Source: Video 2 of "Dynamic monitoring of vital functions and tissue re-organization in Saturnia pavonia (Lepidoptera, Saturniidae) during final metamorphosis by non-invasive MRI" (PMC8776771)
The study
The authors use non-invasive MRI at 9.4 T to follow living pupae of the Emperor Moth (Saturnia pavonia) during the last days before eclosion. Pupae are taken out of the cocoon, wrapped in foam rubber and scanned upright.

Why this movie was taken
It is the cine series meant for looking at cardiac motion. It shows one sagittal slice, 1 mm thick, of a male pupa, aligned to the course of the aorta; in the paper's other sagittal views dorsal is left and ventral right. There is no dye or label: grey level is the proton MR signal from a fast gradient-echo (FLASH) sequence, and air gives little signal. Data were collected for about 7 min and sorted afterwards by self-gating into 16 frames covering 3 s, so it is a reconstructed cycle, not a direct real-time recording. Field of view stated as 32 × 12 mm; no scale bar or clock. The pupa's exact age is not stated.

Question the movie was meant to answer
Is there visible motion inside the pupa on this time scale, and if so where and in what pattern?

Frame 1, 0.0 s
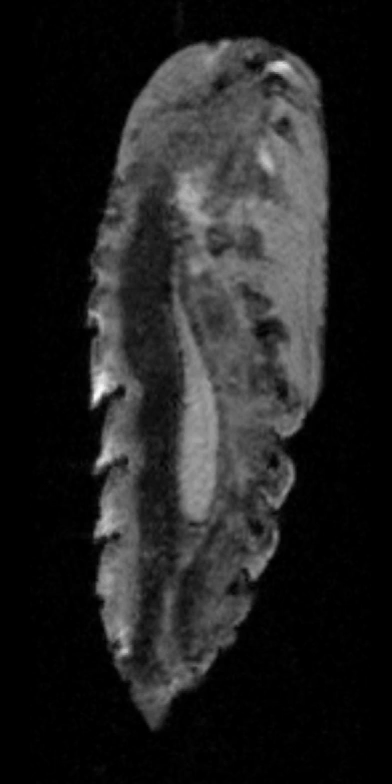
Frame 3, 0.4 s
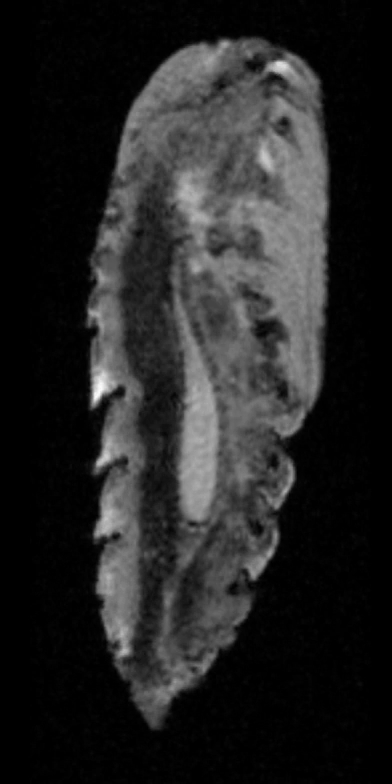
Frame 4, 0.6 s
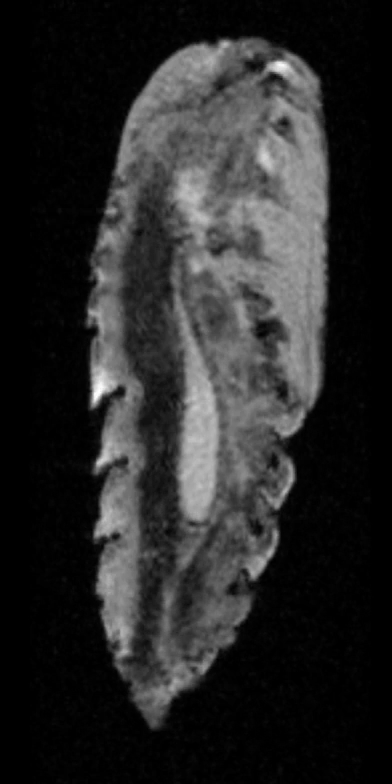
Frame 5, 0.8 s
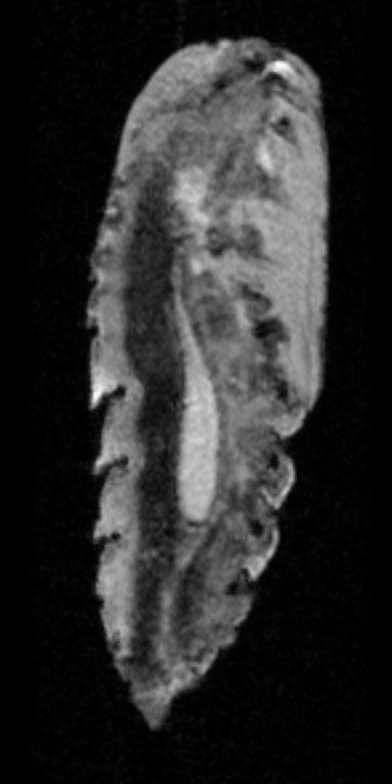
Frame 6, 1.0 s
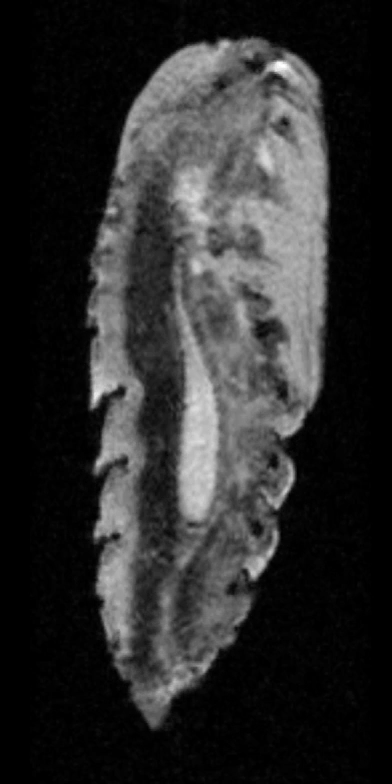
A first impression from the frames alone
A narrowing travels headward and takes almost a whole cycle to cross the abdomen. Seen: the layer thins first in the rear abdomen and is thinnest there near 1.6 s. The thinning passes the first deep fold near 2.4 s, reaches the front of the abdomen near 3.0 s, and nears the thorax border in the opening frames of the closed cycle. By about then the rear is starting to thin again. Inference: transit time is close to the cycle length, so the dorsal vessel probably always holds about one contraction, the next starting as the last runs out at the front. That would give steadier output than a quick squeeze followed by a long rest. It would also explain why thick and thin stretches are always present together and the fixed case needs no body-wall stroke. The cycle is sorted, so the match between transit time and period may be a gating property.

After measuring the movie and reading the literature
Moth heart squeeze fills most of each beat
In one living moth pupa, the averaged heartbeat shows a squeeze that starts near the tail and takes about three quarters of a beat to reach the thorax, with the next one starting as it fades; the source figure already shows this travelling compression over about 3 seconds.

The dorsal heart of an insect pumps by a squeeze that runs along a tube. The question was whether this pupa's squeeze takes nearly a whole beat to travel, so that one contraction is always present. Two tests that this needs cannot be run here: ungated recording of single beats, and other pupae. Everything below is one averaged cycle in one animal.

The observation holds. I traced the inner edge of the dorsal layer in all 16 frames. It moves 6-10 pixels in 22 of 29 printed rows, while the cuticle outside moves 1.5 pixels or less in 25 of 29. It is narrowest in the rear abdomen at frames 8-9, at the first deep fold at frame 13, at the front abdomen at frames 14-16, and beside the thorax at frames 3-4 of the closed cycle. Over rows 600 to 200 the delay is 0.77 of a cycle (0.68-0.84); odd and even frames agree. Start of narrowing and re-widening give 0.74 and 0.81, and 101 of 101 rows narrow once, for about 44% of the cycle. The rear begins again in frames 5-7 while the front is still narrow. 'About three quarters' is more exact than 'almost a whole' cycle.

Some measurements are less tidy. Speed is uneven, 24-48 pixels per frame. The far rear does not fit the delay. A straight-line fit alone is weak evidence, because shuffled orders also fit well. The stronger test is frame order, which is far smoother than any of 1,000 shuffles. A brightness step after frame 9 affects tissue and noise together and leaves the edge unbroken.

The best explanation is ordinary headward heart peristalsis. Gating fixes the displayed period, and linear binning should not stretch a quick squeeze across three quarters of it; that is inference. Variable beats, non-linear binning or hidden reversals remain possible. Steadier output is not shown: the narrowed share of the tract varies from 0.26 to 0.71, and flow was not measured.

The paper already pictures the main point. Figure 5A marks compression at rear, middle and front over about 3 seconds, and the text gives about 20 beats per minute, a 3-second period. I found no plotted delay or wave speed. Movie 5 appears to replay the same cine.

Elsewhere, Manduca pupae show heart flow pulses by MRI, mosquitoes wave-like beats in both directions, and a velvet worm a headward wave with quick contraction and slower expansion. What remains is a modest quantitative footnote to a published figure.

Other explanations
1. Gating makes transit match the period. For: retrospective self-gating with no independent clock. Against: linear phase sorting (assumed) fixes the cycle at 16 frames but does not stretch a quick squeeze into a slow one; measured transit is 0.74-0.81, not 1; one narrowing per row argues against gating on every second beat. Uneven beats or non-linear binning could distort the fraction, and this was not tested. Likelihood as main cause: 0.1-0.15.

2. Air sac or gut movement pressing on the layer. For: the edge borders a dark band, and the gut edges also move. Against: stated ventilation rate is 10-20 per hour, far slower than ~20 per minute, and the delay is head-directed along the whole layer. Gut and layer phases were mapped but not separately fitted. Likelihood 0.05. Gut shifts may be passive results of the heartbeat (inference).

3. Brightness artefact from inflow or display gain. For: bright patches and a gain step. Against: thresholds are local and the edge is continuous through the step. Likelihood 0.03.

4. Reversed beats mixed into the 7 min average. Heartbeat reversal is established in insects (for example a check, mosquito). The sorted movie cannot exclude short discarded or blurred reverse periods; this limits the claim rather than replacing it.

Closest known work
Nearest: PMC8776771 (source, opened): same wave, pictured in Fig 5A over ~3 s with the heart rate; no quantified delay. Left as new: only a measured transit fraction (0.74-0.81) and narrowed phase (0.44) in one animal.

PMC3061581 (Manduca pupa real-time MRI, relevant passages opened): hemolymph pulses through the dorsal vessel at 316 ms per frame; no wave transit found in the passages read.

PMC2944847 (Anopheles, passages opened): wave-like heart contractions in both directions, and flow above 8 mm/s; different insect and method, no matched transit-to-period ratio found in the passages read.

PMC10147947 (velvet worm, passages opened): headward peristalsis at 8.9 mm/s, 168 ms delay over 1.5 mm, contraction shorter and steeper than expansion as here; different phylum, and it pauses between runs of beats.

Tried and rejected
Outer body-wall movement as cause: edge moves 1.5 px or less in 25 of 29 printed rows. Two waves per cycle: rejected, one narrowing in 101 of 101 rows. Scrambled or spliced order: rejected by the shuffle test. Linear-fit R2 as proof: dropped, because the shuffle null is also high. Uniform speed: not supported, 24-48 px per frame. Movie 5 as a replicate: rejected, apparently the same data. Steady output: not supported by the measured geometry.

